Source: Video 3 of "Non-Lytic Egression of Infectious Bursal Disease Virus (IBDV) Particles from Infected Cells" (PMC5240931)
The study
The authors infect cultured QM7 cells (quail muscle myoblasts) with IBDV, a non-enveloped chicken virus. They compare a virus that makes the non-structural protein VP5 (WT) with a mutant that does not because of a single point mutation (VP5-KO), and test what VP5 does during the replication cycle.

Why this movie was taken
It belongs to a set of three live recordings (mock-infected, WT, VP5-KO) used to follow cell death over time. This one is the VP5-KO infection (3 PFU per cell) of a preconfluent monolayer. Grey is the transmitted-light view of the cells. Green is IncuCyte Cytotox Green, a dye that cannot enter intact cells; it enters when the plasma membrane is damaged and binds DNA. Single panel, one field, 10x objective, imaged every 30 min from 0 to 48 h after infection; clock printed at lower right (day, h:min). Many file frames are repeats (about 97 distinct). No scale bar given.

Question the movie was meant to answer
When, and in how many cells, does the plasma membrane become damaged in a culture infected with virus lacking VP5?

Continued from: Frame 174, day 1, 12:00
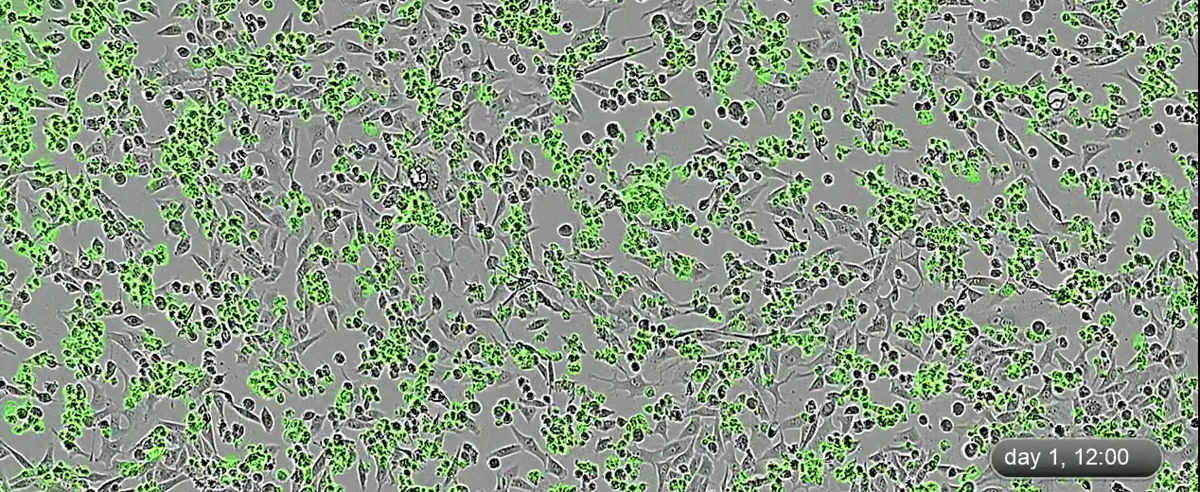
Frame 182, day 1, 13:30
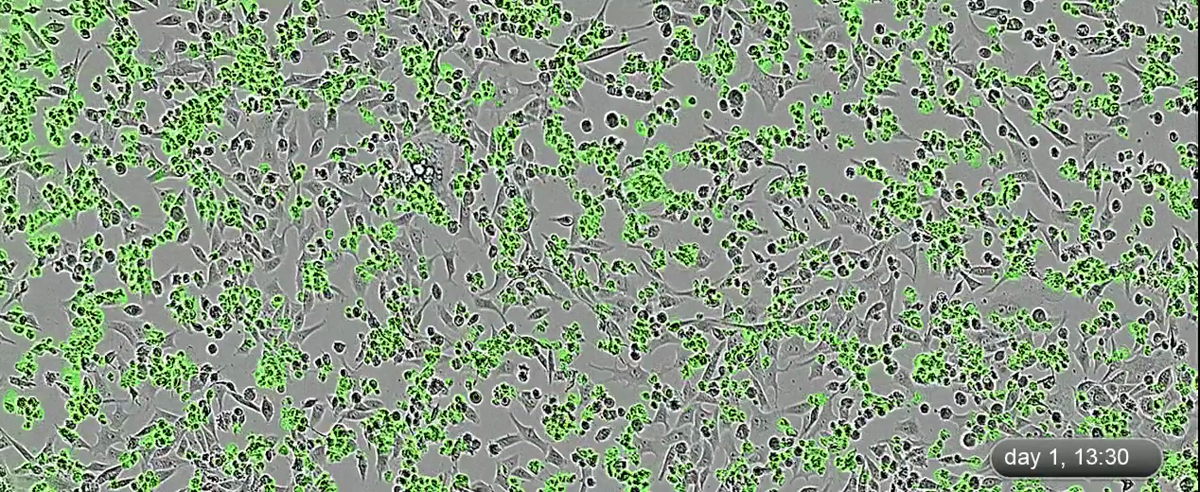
Membrane failure continues slowly among myoblasts that had already rounded up, while the dye-positive area rises only slightly over these 90 minutes. On the left side, a short row of dark cells at the upper end of a large positive clump mostly excludes dye through 13:00, then is largely positive by 13:30. The dark group just above it still mostly holds its barrier, so neighbours at a similar stage of shrinkage do not rupture together.

The bubble-filled cell upper left of centre does not collapse like the earlier vacuolated one. Its bright bubbles sit in a pale, granular body that was already spread at 11:30 and stays so, with positive corpses lying against and partly over it. It shows no clear dye entry of its own, so the bubbles develop in a cell that keeps both its attachment and its barrier. Vacuolation or blebbing of an injured cell are both possible, and large vacuoles or blebs do not by themselves mean a leaky membrane.

Flat and spindle cells remain attached and dye-free. The slow rise probably reflects fewer susceptible cells plus loss of dead material, rather than an end to killing.

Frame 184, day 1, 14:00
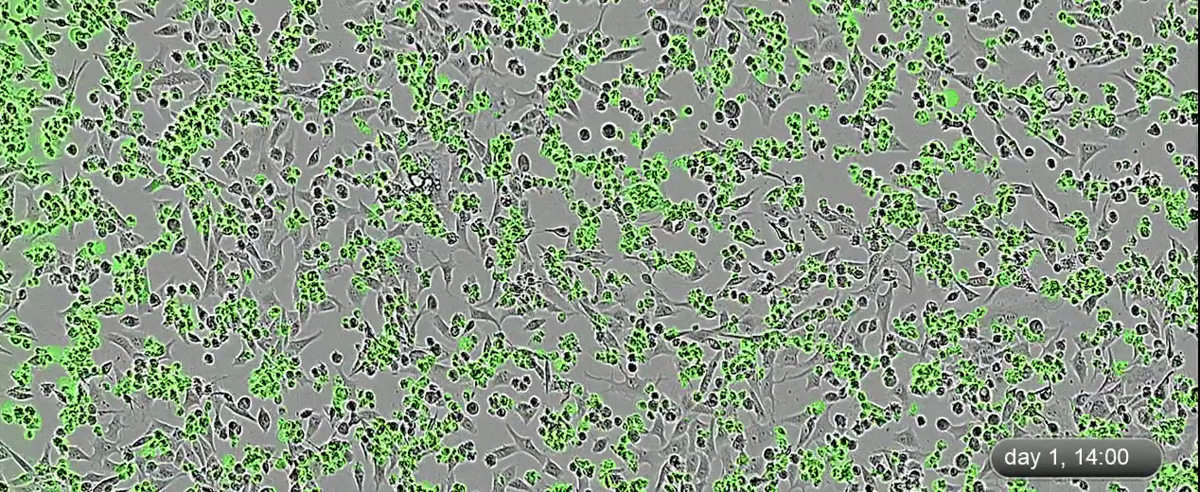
Membrane failure changes little across the culture in this half hour. Most compact, shrunken dye-positive myoblasts stay in place, and the dye-positive area rises only slightly.

The clearest additions are smooth, diffuse signals. The brightest is a rounded body in the upper part of the right side. It appears by 14:00 against a dark, collapsed cell whose rim was already partly dye-positive at 13:30, so it is probably that cell breaking open and its chromatin swelling out. Another appears beside the left-side dark group, near a round cell that was already partly positive, and a third borders the large positive clump below it. These two could be fresh ruptures or drifting DNA-rich debris. Some such signals have drifted off quickly, but the broad body near the centre has stayed for three hours, so a smooth outline alone does not tell rupture from debris.

The dark group itself still mostly excludes dye, so close contact with lysed neighbours does not promptly break its membranes. The bubble-filled cell upper left of centre also keeps its bubbles without clear dye entry. Spindle and flat cells remain attached and intact.

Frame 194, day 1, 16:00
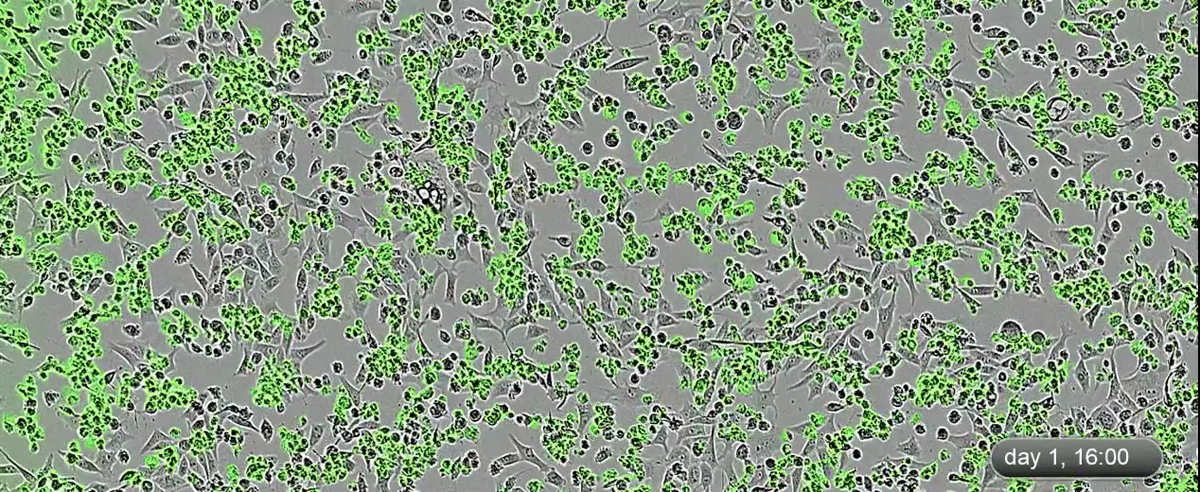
Dead material is now loosening and leaving the layer, yet the dye-positive area still rises by almost a tenth over these two hours, so new lysis outpaces the loss. The broad positive mass near the centre changes shape by 15:00 and leaves its site by 15:30, exposing bare substrate and a pale flat cell. A similar mass appears to its right at 15:30 and is gone by 16:00. This is probably one loose raft, the corpse of the vacuolated cell with adhering dead cells, drifting away about four hours after that cell ruptured. Attachment therefore fails well after the membrane does.

Injury also reaches cells that were still spread. In the right part of the layer, a broad, granular flat cell persists to about 15:00. By 15:30 its area is bare and a large round, dye-excluding cell sits at its lower edge, probably the same cell retracting. The bubble-filled cell upper left of centre becomes more compact, with fewer, larger bubbles, possibly merging vacuoles, still without clear dye entry. Both support retraction before lysis. The smooth rounded body in the upper part of the right side stays in place. Other flat and spindle cells remain intact.

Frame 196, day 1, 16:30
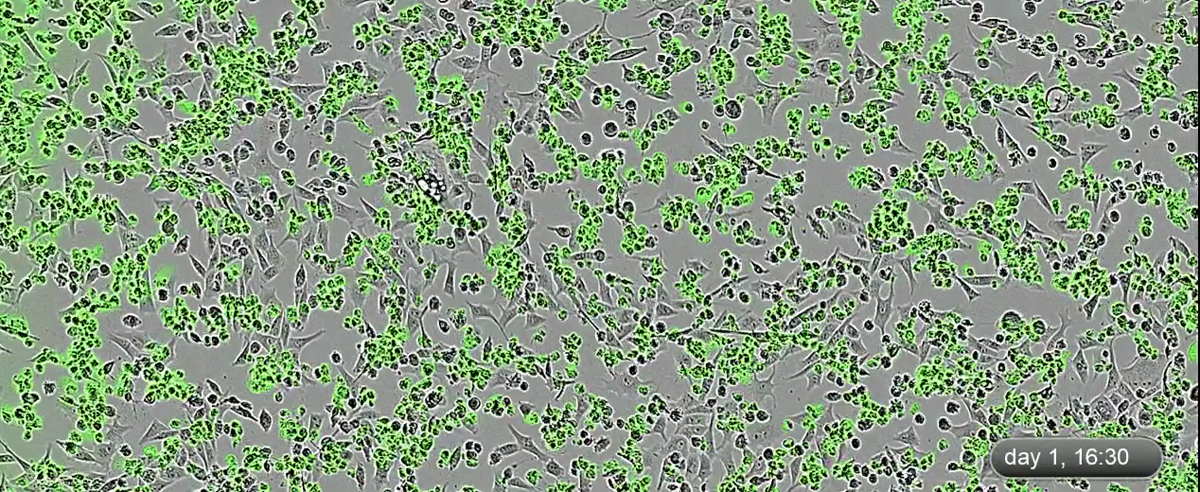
Membrane failure makes little net progress in this half hour. In the lower left part of the layer, a largely dye-positive clump still holds several dark, dye-excluding cells on its upper side, about as many as before, so corpses and sealed cells stay mixed in the same clump.

Just above it, one probable rupture is caught. Two dark, dye-free round cells lie side by side at 16:00, next to bare substrate. By 16:30 only one is left, still mostly excluding the dye, and a smooth dye-positive patch with a few compact remnants lies just beside it. The missing cell probably broke open and spilled or swelled its chromatin, although drifting debris landing there remains possible. An older smooth patch to its left shrinks back to compact positive cells, as if its looser DNA were dispersing.

The bubble-filled cell upper left of centre still shows no clear dye entry. Nearby spindle and flat cells keep their shape and attachment, so the surviving fraction is not visibly collapsing as a group.

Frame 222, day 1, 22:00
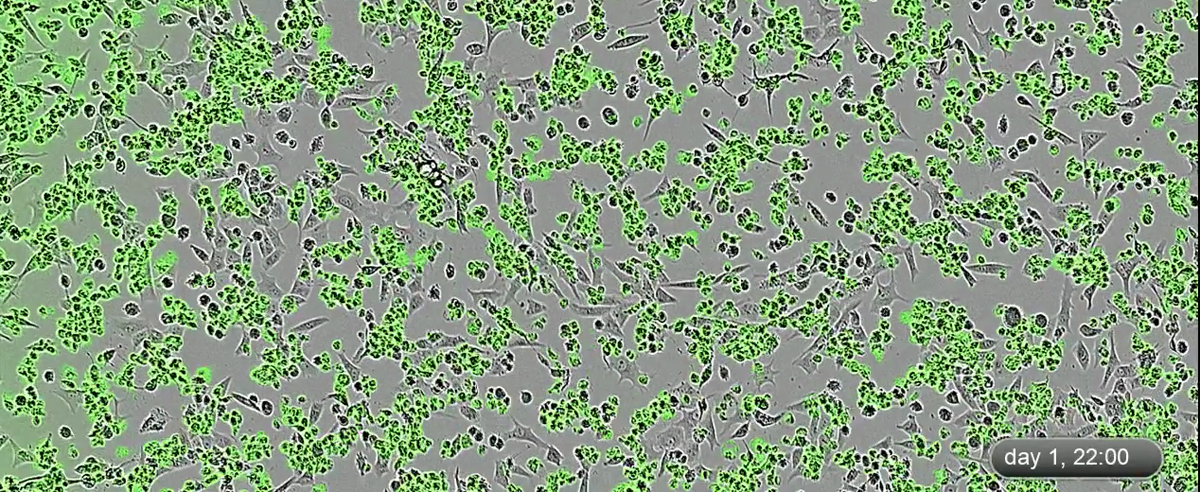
Membrane failure keeps advancing slowly, mostly by converting myoblasts that had already rounded up, so the dye-positive area rises by about a tenth over these five and a half hours. Below and right of the bubble-filled cell, a small isolated knot of dark cells, only partly positive until about 18:00, is largely positive by 20:00. Some dark cells beside the bubble-filled cell also convert, while others still hold. The smooth oval patch left by the probable rupture in the lower left stays in place, so it is attached remains, not passing debris.

Flat cells also continue to be lost. Right of centre near the top, a pale, star-shaped cell carrying several positive corpses narrows from about 18:30 and is a dark body with thin branches by 19:00. Its own branches take up no dye through 22:00. It probably retracts while its adhesions hold, again placing shape collapse before lysis. A second flat cell, near the isolated knot, draws into a small dark spindle by 20:00.

The bubble-filled cell retains fewer, larger compartments without clear dye entry, which favours long-lived vacuoles over blebs. A diffuse positive body left of it appears at 21:00 and is gone by 22:00, probably drifting DNA or a loose corpse. Other flat and spindle cells stay intact, so killing is still incomplete.

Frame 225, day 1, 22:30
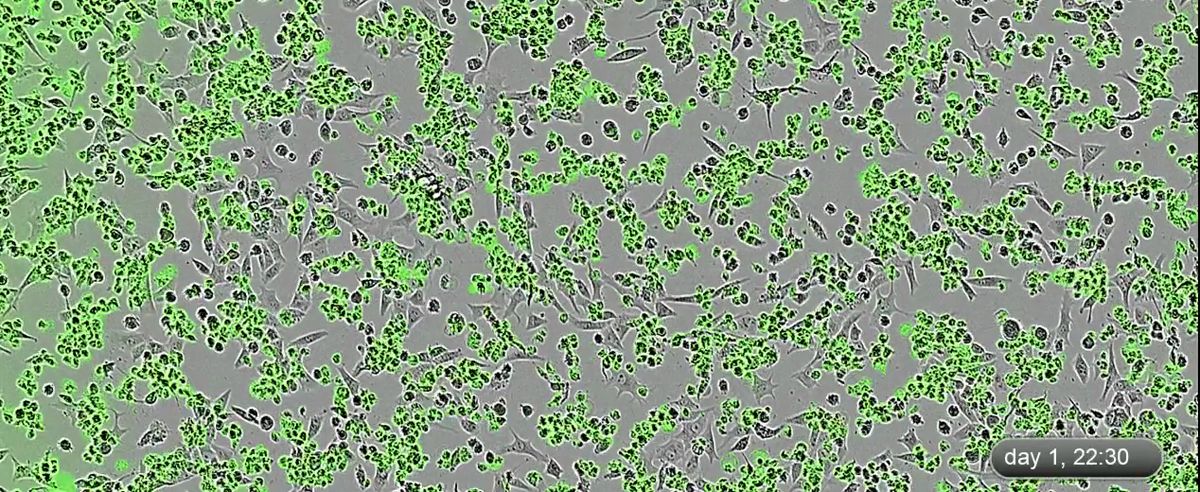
Membrane failure makes little visible progress in this half hour. The dye-positive area is nearly unchanged, and most compact dead myoblasts stay in place, as do many rounded cells that still exclude the dye.

The bright compartments of the bubble-filled cell upper left of centre are smaller than half an hour ago, continuing a gradual shrinkage over the last two hours, still without clear dye entry across the cell. Vacuoles could be losing fluid or dividing, or surface blebs could be retracting, and a focus change may add to the effect. Shrinkage this gradual still fits vacuoles better than rapid blebbing, but does not exclude it.

In the lower left part of the layer, a smooth diffuse positive patch disappears while compact positive cells beside it remain, consistent with loose DNA or a corpse drifting away. The retracted star-shaped cell keeps its thin, dye-free branches, so collapse has not yet clearly led to lysis there. Flat and spindle survivors remain attached among the dead.

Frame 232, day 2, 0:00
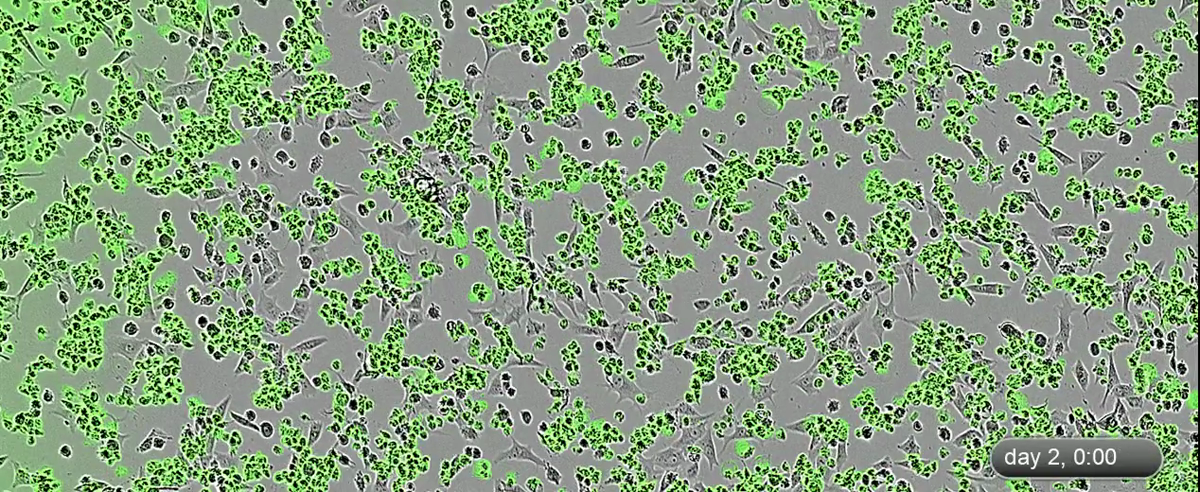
Membrane failure is still creeping upward at 48 hours, with the dye-positive area up only 2% in these 90 minutes and covering about a third of the field. Right of centre near the top, the retracted star-shaped cell holds its branches to 23:30. By 0:00 they are gone, and a compact dye-positive body remains beside a faint, clear, round outline. It has probably ruptured with its membrane ballooning out, about five hours after it collapsed. On the left side, a diffuse positive body appears only at 0:00 where loose dead cells had come and gone, so it could be a fresh rupture or a drifting corpse. Below it, the broad, speckled oval patch left by the probable rupture of a shrunken cell keeps its outline.

The bubble-filled cell keeps mostly small bright compartments and shows no clear dye entry. Flat and spindle survivors remain.

At this hour roughly four fifths of the compact dark bodies are dye-positive. The mock culture has closed into a nearly continuous sheet with about 1% of its field positive, so the killing is viral. The WT culture has levelled off at a similar area, so VP5 is not needed for the final extent of lysis.

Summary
IBDV-infected myoblasts pass through two stages here: they first lose their spread shape, then, often hours later, their membrane barrier. At 0:00 they form a nearly closed sheet of aligned spindles, with only sparse Cytotox Green-positive DNA. For about 12 hours the sheet stays intact, probably while the virus enters and replicates unseen by the dye, although dark round cells already exceed those in the mock culture by then. Rounding and shrinkage become widespread by 18:00 throughout the field, as expected if most cells were infected together. Membrane failure follows, rising fastest from about 20:30 into the first hours of day 1, mainly in cells already rounded. This order fits apoptosis ending in lysis. In chicken DF-1 cells, IBDV-induced death is associated with cleavage of the pore-forming protein gasdermin E (PMC11784259), so rupture may be active; the dye cannot identify the pathway.

Lysis then slows around the morning of day 1 (about 5:30 to 10:00), climbs somewhat faster again to about 16:00, and continues slowly to the end, as fewer susceptible cells probably remain and some dead material drifts away. By day 2, 0:00, large dye-positive clusters lie among bare substrate, dye-free round cells and scattered flat or spindle survivors.

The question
The movie answers timing clearly and cell number only partly. Without VP5, dye-positive area stays near background to about 12:00, is about 2% of the field at 18:00, 10% at 23:30, 17% by day 1, 2:30, 30% by 16:00 and 34% at day 2, 0:00. Among compact dark bodies, fewer than a tenth are positive at 18:00, about half in the early hours of day 1 and roughly four fifths at the end. These are estimates: clumping, lost corpses, diffuse DNA signal, the choice of threshold and a growing haze along the left edge prevent an exact count.

The mock culture stays healthy, closes its gaps and reaches only about 1%, so the damage is viral. The WT culture starts earlier, reaching 1% to 2% of the field about three hours sooner. The VP5-KO culture catches up at about 22:00, runs slightly ahead into early day 1, and ends at a similar extent (34% against 30%). Loss of VP5 therefore does not prevent or greatly reduce lysis; a later start is suggested, but one field of each cannot establish it. Other work disagrees on whether VP5 promotes or restrains death (PMC4401730).

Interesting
1. The delay from shrinkage to rupture varies greatly: some clumps hold their barrier for many hours, while one tapered cell collapses and breaks open within about an hour. Infectious virus might accumulate inside dying but sealed cells. The variation is well supported; virus retention is a guess. Caspase reporters, caspase inhibition and separate titration of cells and medium over time would test it.

2. Flat and spindle cells remain dye-free at 48 hours, although 3 PFU per cell should reach about 95% of equally susceptible cells. They may be uninfected, resistant, protected by interferon or slow to die. Some collapse late, such as the star-shaped cell that retracts at about day 1, 19:00 and probably ruptures by day 2, 0:00. VP3 staining, single-cell RNA measurement and rechallenge could separate these.

3. A broad granular cell, possibly a fused myotube, is visible from the first hours and grows large bright compartments from about day 1, 9:30, which later merge and slowly shrink, without clear dye entry to the end. A similar broad cell near the centre retracts, fills with bubbles and ruptures between 10:30 and 11:00. This could be vacuole remodelling or blebbing; I am unsure, and two cells may not be typical. Higher-magnification imaging with membrane and endosome markers, plus viral staining, would distinguish them.

